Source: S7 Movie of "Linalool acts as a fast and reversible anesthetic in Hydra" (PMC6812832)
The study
The authors test linalool, a plant-derived alcohol, as a possible anesthetic for the freshwater polyp Hydra. They look at its effects on movement, health, grafting, live imaging and regeneration, and compare it with other anesthetics.

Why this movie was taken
It is part of the tests of long-term imaging. According to the caption, an unconstrained whole polyp in Hydra medium (control) is shown first, then an unconstrained polyp in 1 mM linalool, one after the other. It is unsure which frames belong to which part: the first and last usable frames seem to share the same debris, so both may come from the linalool part. The methods describe polyps in 35 mm dishes in 2 mL of 1 mM linalool, imaged every 5 min for 24 h without moving the stage; the interval in this file may differ. Images are greyscale transmitted light with no fluorescent marker visible; the strain is not stated. The printed clock is in minutes (0 to 1440) and may restart between parts. Playback 10 fps. Scale bar 0.5 mm.

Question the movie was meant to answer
How much does an unconstrained polyp move and change shape or position over time in each solution?

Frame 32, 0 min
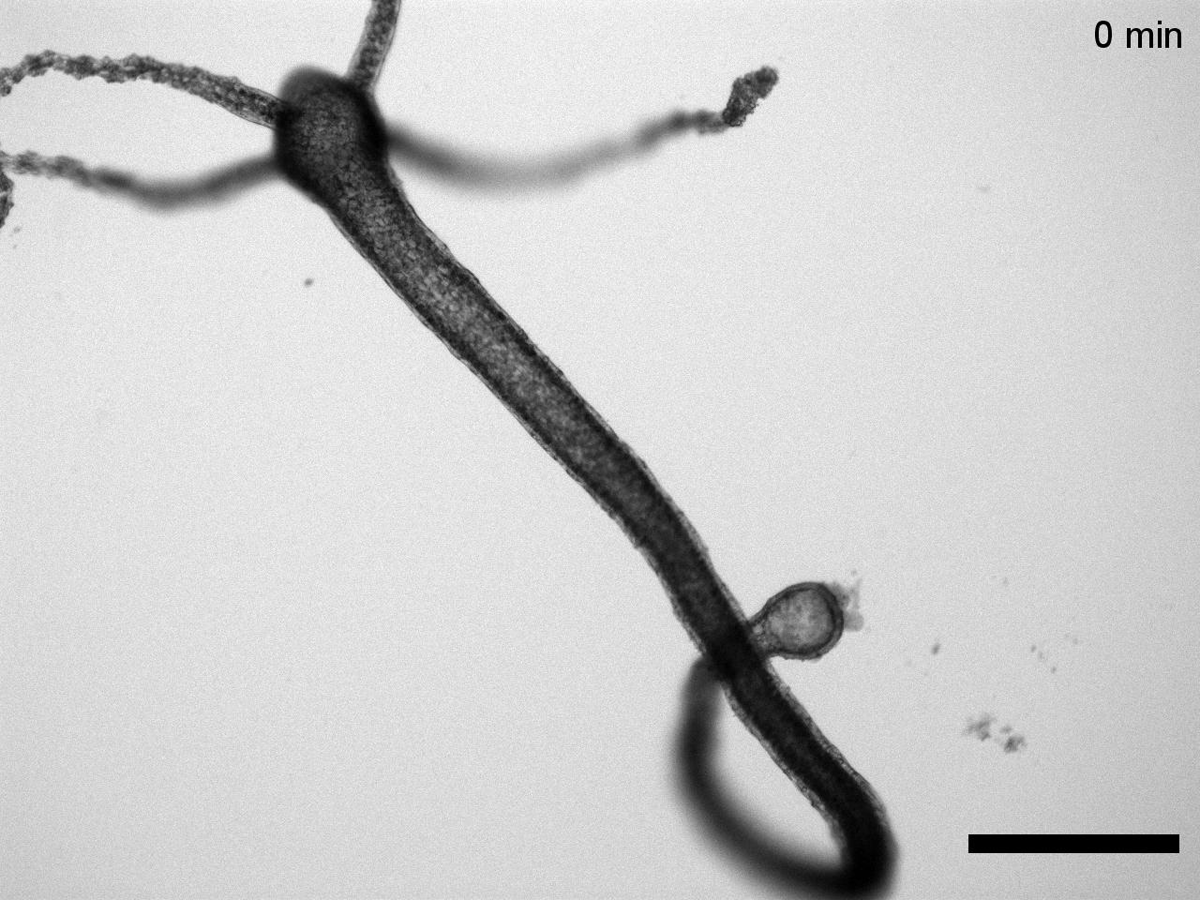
The animal is a *Hydra* polyp, a tube of two epithelial layers, ectoderm and endoderm, around a gut cavity. A ring of tentacles surrounds the mouth on the hypostome, and the basal disc at the other end secretes adhesive. The epithelial cells are themselves the muscle: ectodermal fibres run lengthwise and shorten the body, while endodermal fibres run around it and, working against the fluid-filled gut, help lengthen it. Nerve nets drive this.

The control polyp, in medium alone, has just shown that behaviour. Sampled every 5 min, it goes from over 2 mm long at 0 min to a ball about 0.5 mm across with stub tentacles at 5 min, is short again at 40 and 80 min, and points to every side of its foothold. The foot stays put until 85 min, but by 90 min the polyp has left the field and does not return by 100 min, so it has probably detached and moved away.

The clock now restarts with a second polyp, in 1 mM linalool. It is relaxed and extended, with a slender column over 2 mm long before a sharp bend, and at least four tentacles reach outward, their beaded surfaces fitting batteries of stinging cells. The aboral stalk loops back beneath the column, leaving the focal plane. The pale bulb beside the column is probably the basal disc, since debris clings to it as to adhesive mucus. One frame cannot separate anesthesia from ordinary rest.

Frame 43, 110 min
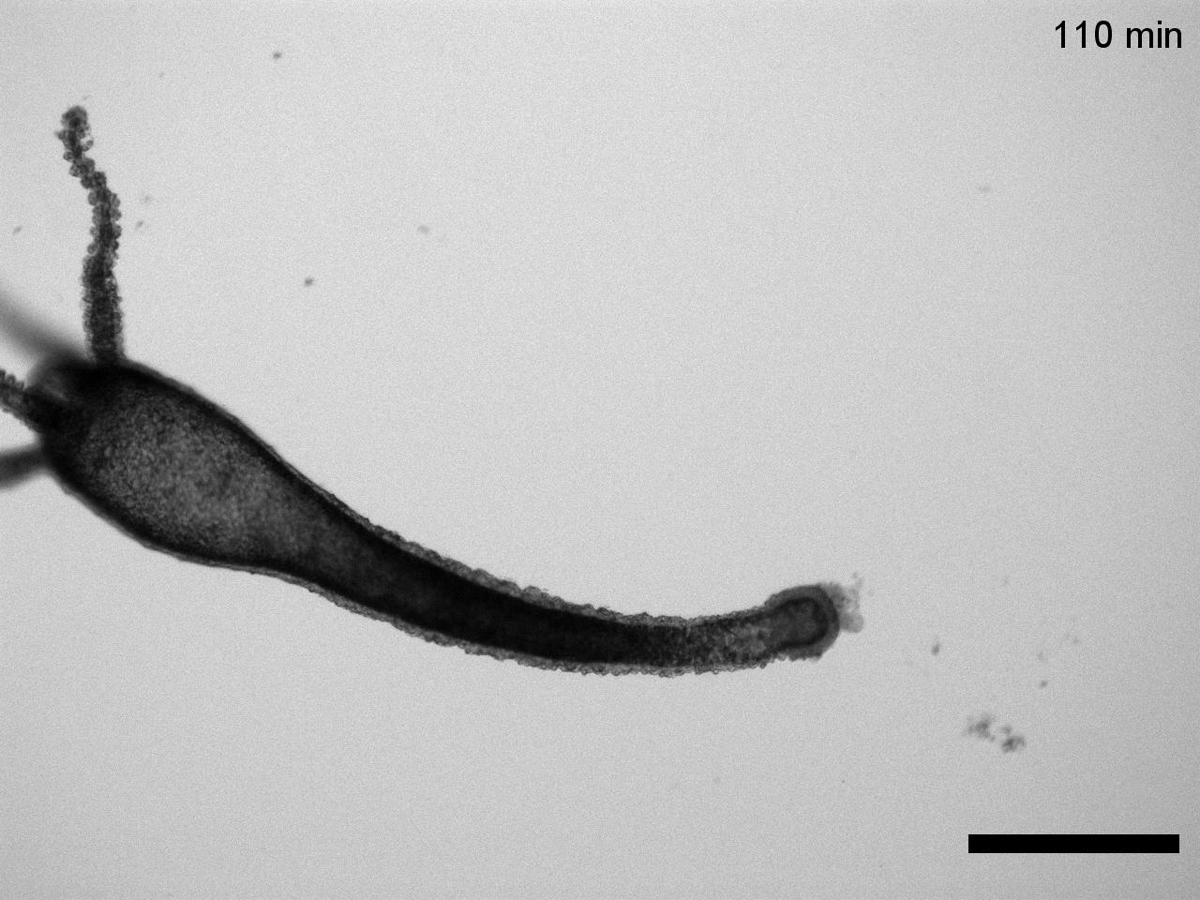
The polyp in linalool stays anchored but pulls its body in. As the loop unwinds, the pale bulb proves to be the basal disc at the end of the stalk, fixed in place throughout. The head swings around this foothold while the column shortens steadily from roughly 3 mm to 2 mm. At least one tentacle still hangs long and thin until 60 min; from 70 min the tentacle seen best is short, with crowded stinging-cell batteries.

Gut fluid is nearly incompressible, so the shortened upper column bulges to about 0.4 mm, roughly twice its starting width. Ectodermal fibres may be holding more lengthwise tension, or the endodermal ring fibres may be losing the tone that kept the polyp long and thin; osmotic water entry may add to the swelling. Along the lower column, the ectoderm turns bumpy as its cells bunch up.

*Hydra* contractions normally take only seconds (PMC10396340), and the control balled up between two frames, so this slow trend suggests changing tone rather than contraction bursts, though brief ones between frames would be missed. Linalool has not fully immobilised the polyp.

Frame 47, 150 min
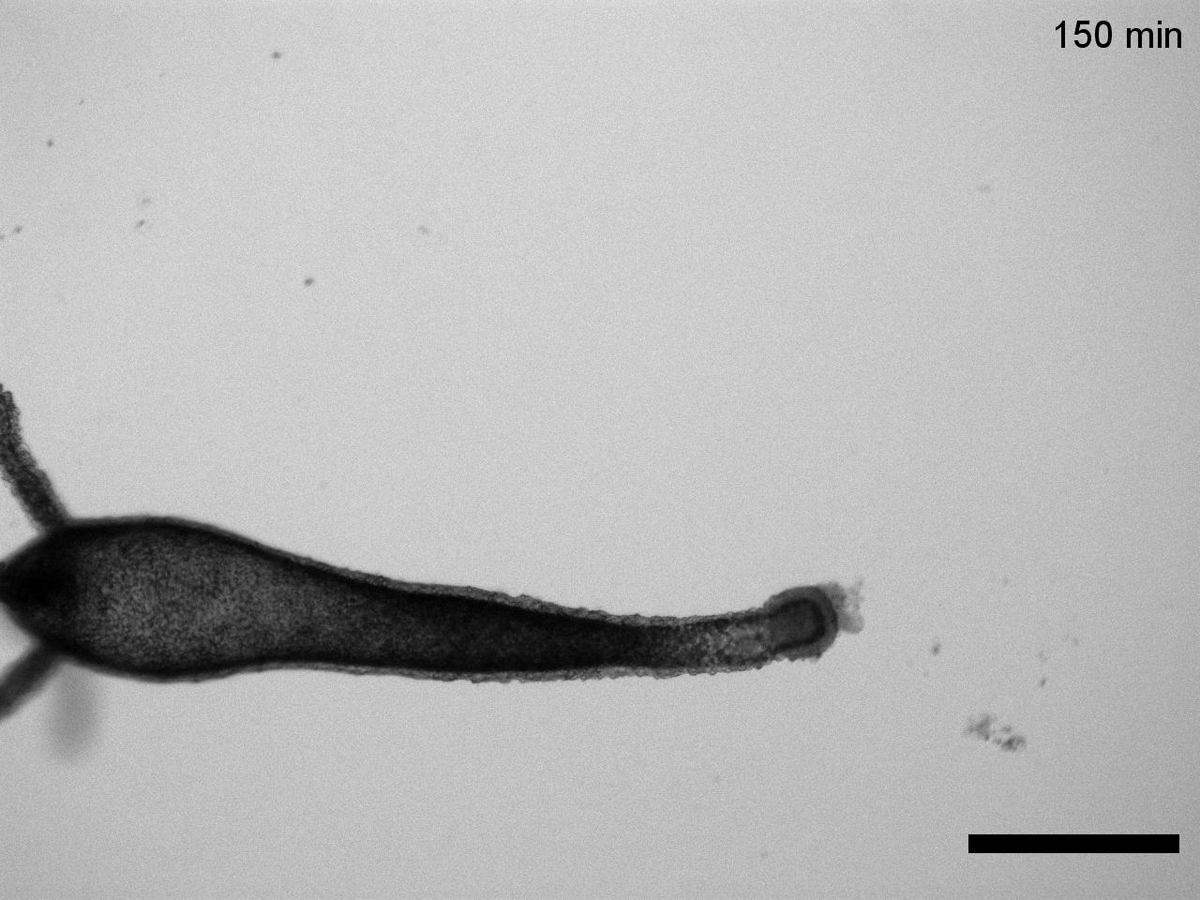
The polyp now holds its length and mainly changes posture, still anchored by the basal disc. The column stays close to 2 mm, so the earlier shortening has levelled off. Most of the head's swing happens in the first 10 minutes. It then slows to a slight drift as the curved column straightens, probably because lengthwise tension in the ectodermal fibres evens out between the two sides. Passive sagging or drift of a relaxed body could look the same.

The upper bulge widens little, but its translucent zone spreads toward mid-column and the taper softens. Some gut fluid is probably reaching mid-column as the ring fibres there yield, stretching and thinning the wall so that more light passes; slow osmotic filling remains possible.

Around the conical hypostome, a tentacle swings below the focal plane or into view, suggesting that the head tilts or rolls slightly. Such slow movement around a fixed foot is far quieter than the control polyp, which changed direction by tens of degrees in most 5-minute steps, and fits dampened neuromuscular activity in linalool.

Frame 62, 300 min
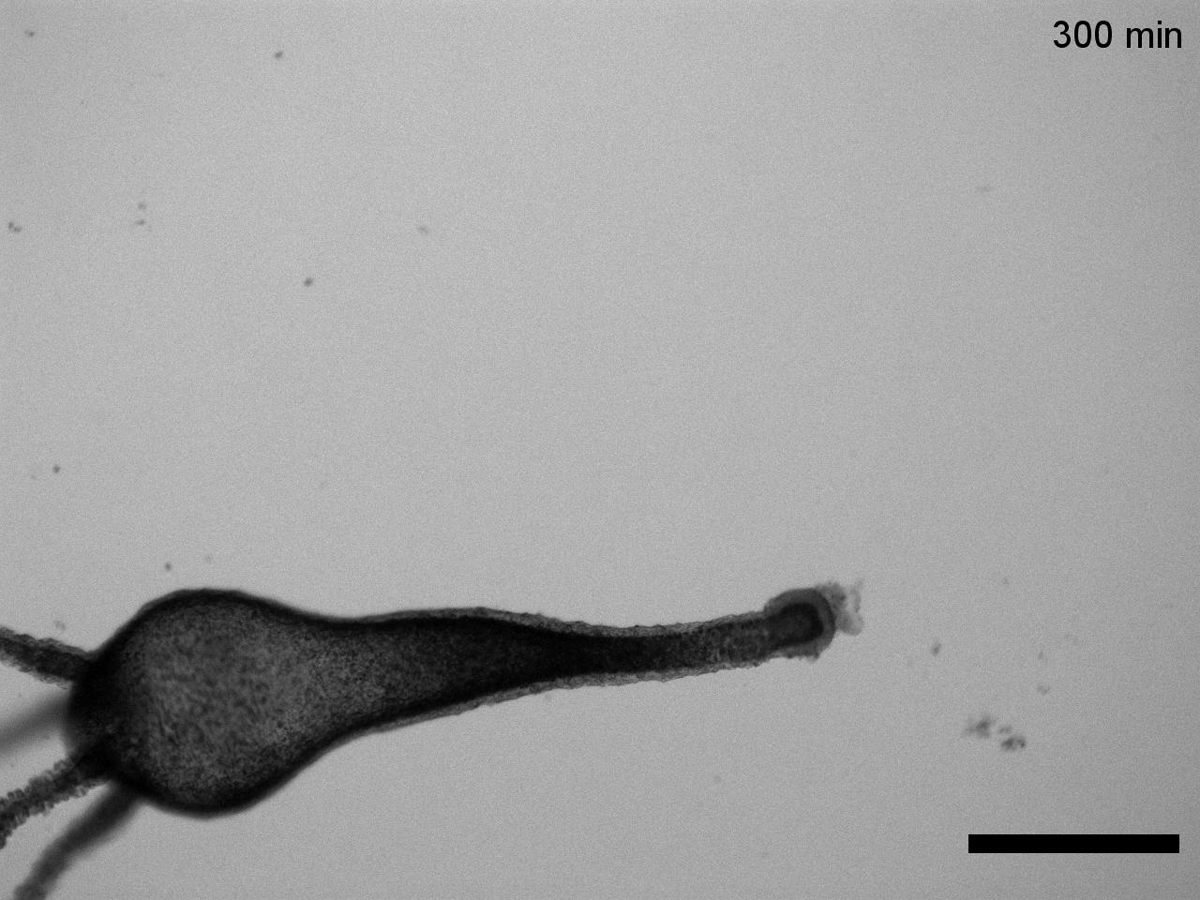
The polyp is still actively reshaping itself on its anchored basal disc. Its head sways to one side by 200 min, returns by 230 min, then swings back to that side by 300 min. These reversals weaken my earlier idea of passive sagging. They fit ectodermal fibres tightening on alternate sides of the column, though weak water currents could contribute.

Body length also fluctuates. The column is shorter and rounder at 230 min, lengthens slightly by 250 to 270 min, then shortens to about 1.8 mm, so the earlier levelling off was only temporary. The upper body widens from about 0.4 to 0.55 mm, while the taper below it becomes sharper. Gut fluid now probably collects headward, held there by ring-fibre tone in the lower column; osmotic filling may add to it.

The hypostome comes into view as a pale dome, then is hidden again as the head tilts and the tentacles rearrange. No full contraction into a ball is seen, unlike in the control. Local muscle activity can still persist in linalool: in this study's pinch test (S8 Movie), a polyp in 1 mM linalool raises calcium only in patches near the pinch, whereas in medium the whole column brightens and contracts.

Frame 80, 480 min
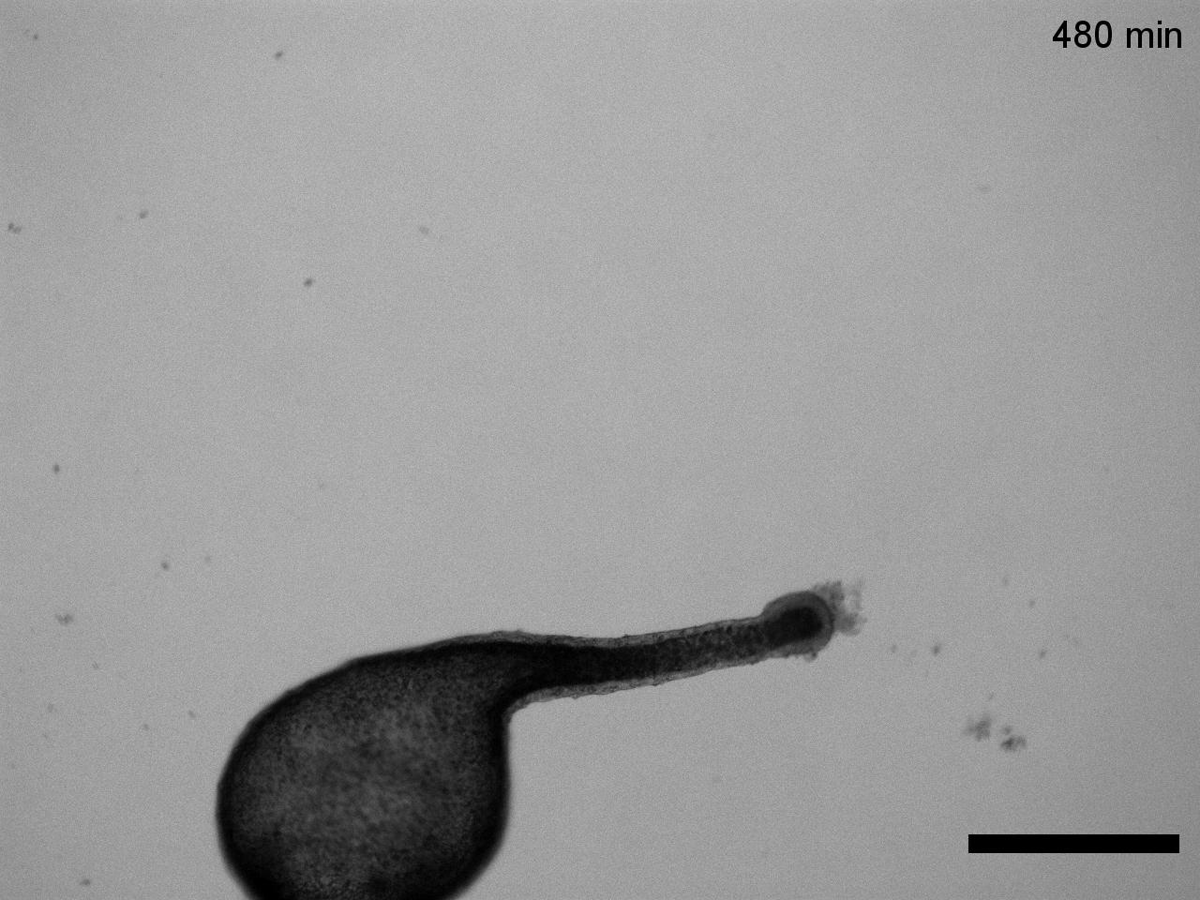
The polyp keeps swinging on its fixed basal disc while its upper body inflates. The head bends to one side by 360 min, stays there at 390, returns by 420 and has bent back by 480, now with a sharp kink where the bulge meets the stalk. Repeated reversals again suggest alternating pull by ectodermal fibres, although currents could still push such a bulky body about a thin stalk.

The bulge grows from about 0.55 mm wide to 0.62 mm by 450 and nearly 0.7 mm at 480, as mid-column tissue rounds into it and the lower stalk stays narrow. Redistributed gut fluid explains part of this, but the hours-long growth strengthens the case for osmotic filling. In other work, water steadily enters the epithelium, passes into the gut and is periodically voided through the mouth, and nerve-free polyps, which hardly contract, become distended because the mouth stays closed (PMC10942621). Linalool probably brings this polyp close to that state: with contraction bursts and mouth opening dampened, water goes on entering but leaves less often. The mouth is not seen, so this remains an inference.

The tentacles are short with hooked tips, suggesting some tone remains. The head and tentacles are out of view at 480.

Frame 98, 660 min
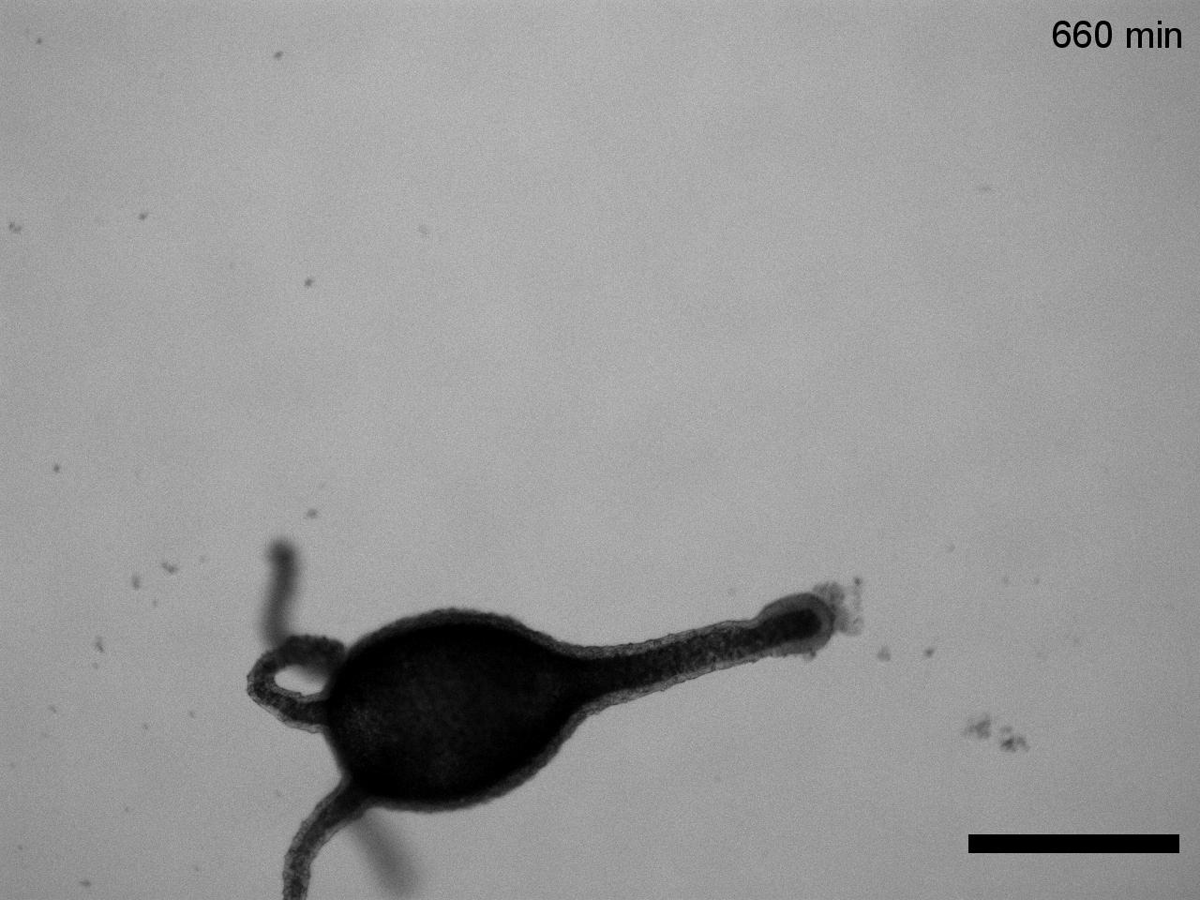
The polyp partly empties its gut. Until 610 min its upper body stays inflated at about 0.65 to 0.7 mm wide, then narrows to 0.6 mm by 620, 0.54 mm by 630 and 0.48 mm by 660. The body also shortens, from roughly 1.4 to 1.2 mm, and the stalk does not swell, so fluid has left rather than moved footward. This supports slow osmotic filling over the earlier redistribution idea. In other work, *Hydra* voids gut fluid through the mouth and possibly through a pore in the basal disc (PMC10942621); the mouth is the likely exit here, though no opening is seen. A few new loose particles drift in the water beyond the head by 650 min; they may be expelled material or simply stirred-up debris.

As the wall recoils, its cells probably become taller and crowd together, which explains the darker body and the ectodermal layer now visible around it.

The head straightens by 510, bends again by 550, and straightens by 580 to 600, while tentacles curl, loop and, in one case, reach outward. Muscle activity therefore probably persists, so in linalool emptying seems infrequent rather than abolished.

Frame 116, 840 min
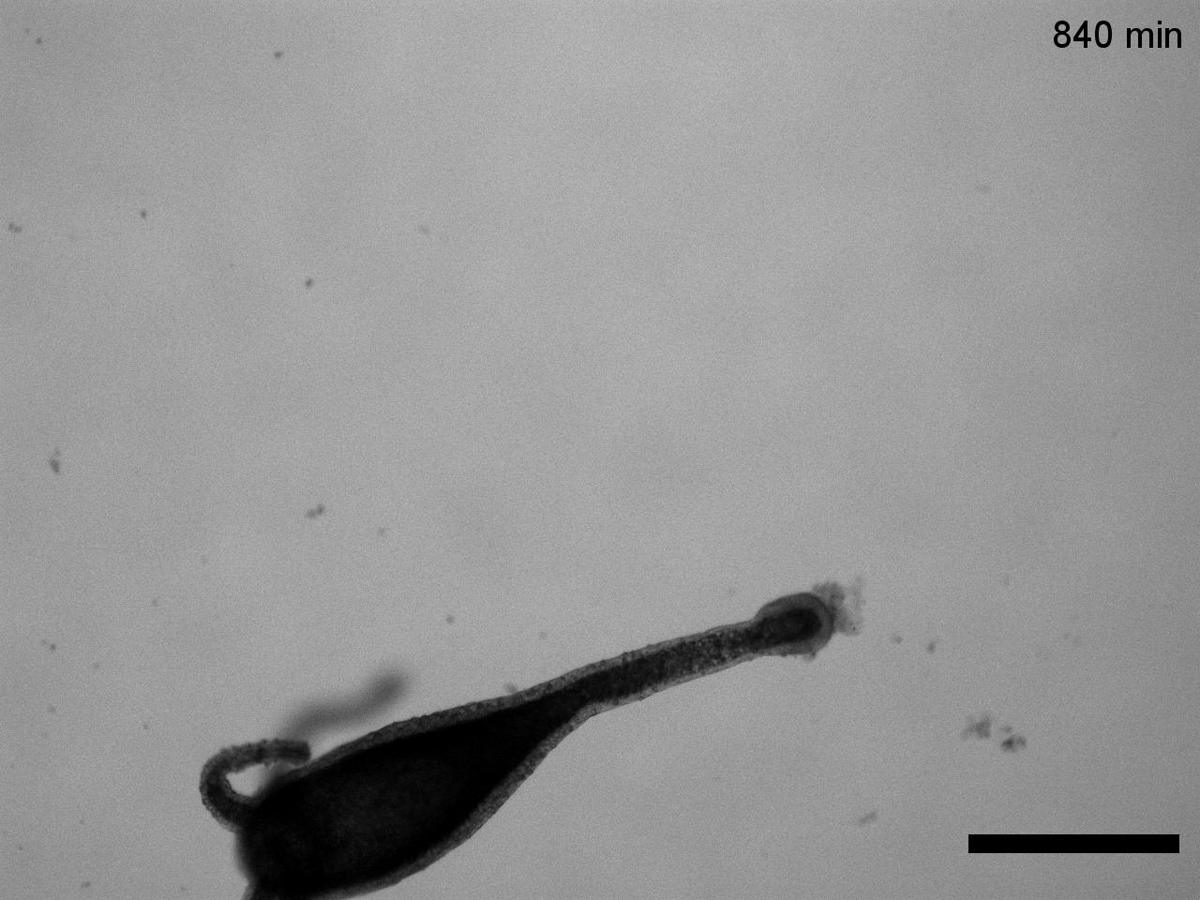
The polyp now lengthens and slims, still held by its basal disc. The upper body first narrows, from about 0.48 to 0.42 mm by 720 min, with little gain in length. It then extends from roughly 1.2 mm at 750 to 1.5 mm at 840, when it is about 0.35 mm wide. Endodermal ring fibres are probably tightening while lengthwise ectodermal tension eases, so gut fluid pushes the column longer. The rounded bulge becomes a long taper, suggesting that some fluid spreads footward; further loss through the mouth is possible but not seen.

The gut does not visibly refill in these three hours, unlike its earlier swelling, so osmotic uptake must be slow, matched by expulsion, or less important than I suggested.

Between 740 and 750 min the head swings back slightly and the tentacles change places around it: the looped one, still looped, moves to the other side of the head and a blurred one appears, which fits a roll about the long axis. The head then swings sharply between 790 and 800 and partly returns by 840, while another tentacle curls toward the body. Posture is therefore still changing in linalool, probably through muscle activity, without detachment.

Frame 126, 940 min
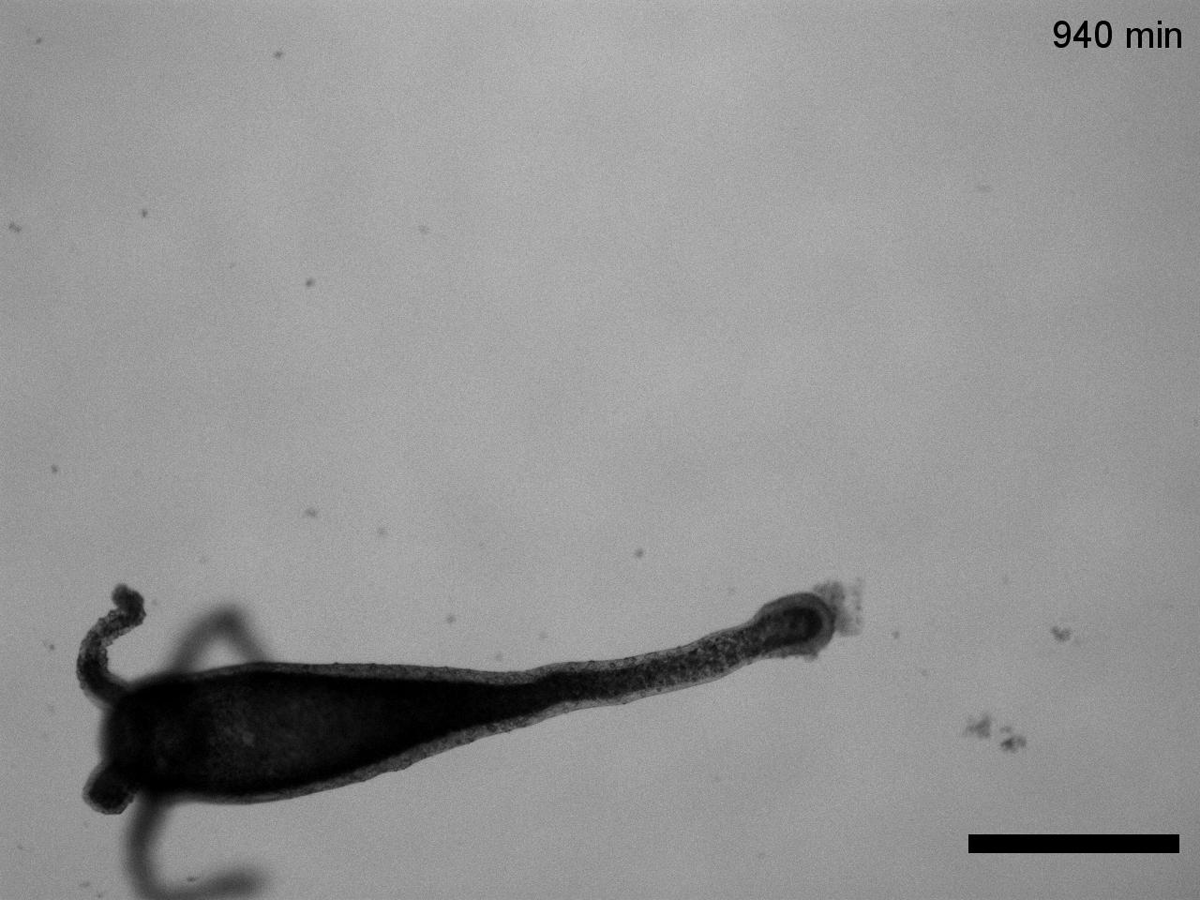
The polyp keeps lengthening on its fixed basal disc, from about 1.5 mm to 1.7 mm. The gain is gradual, while the upper body stays about 0.32 to 0.35 mm wide and tapers more gently. Endodermal ring-fibre tone, with lengthwise ectodermal fibres relaxing, probably continues to push gut fluid along the column. Since length rises with little slimming, no further loss through the mouth is needed to explain the shape, and there is no obvious refilling.

The head drifts a few degrees one way until 910 min, then swings back by roughly 13 degrees by 930 and holds there. Only after that, between 930 and 940, does the hooked tentacle, until then curled over the body wall, open outward. Another tentacle had already begun to bend by 890 and ends as a sharp elbow, so the tentacles act partly independently of each other and of the head. This favours local contraction of their epithelial muscle over one current sweeping everything, although the head swing itself could be partly passive. In linalool this polyp thus keeps slow, local muscle activity without visible full contraction or detachment.

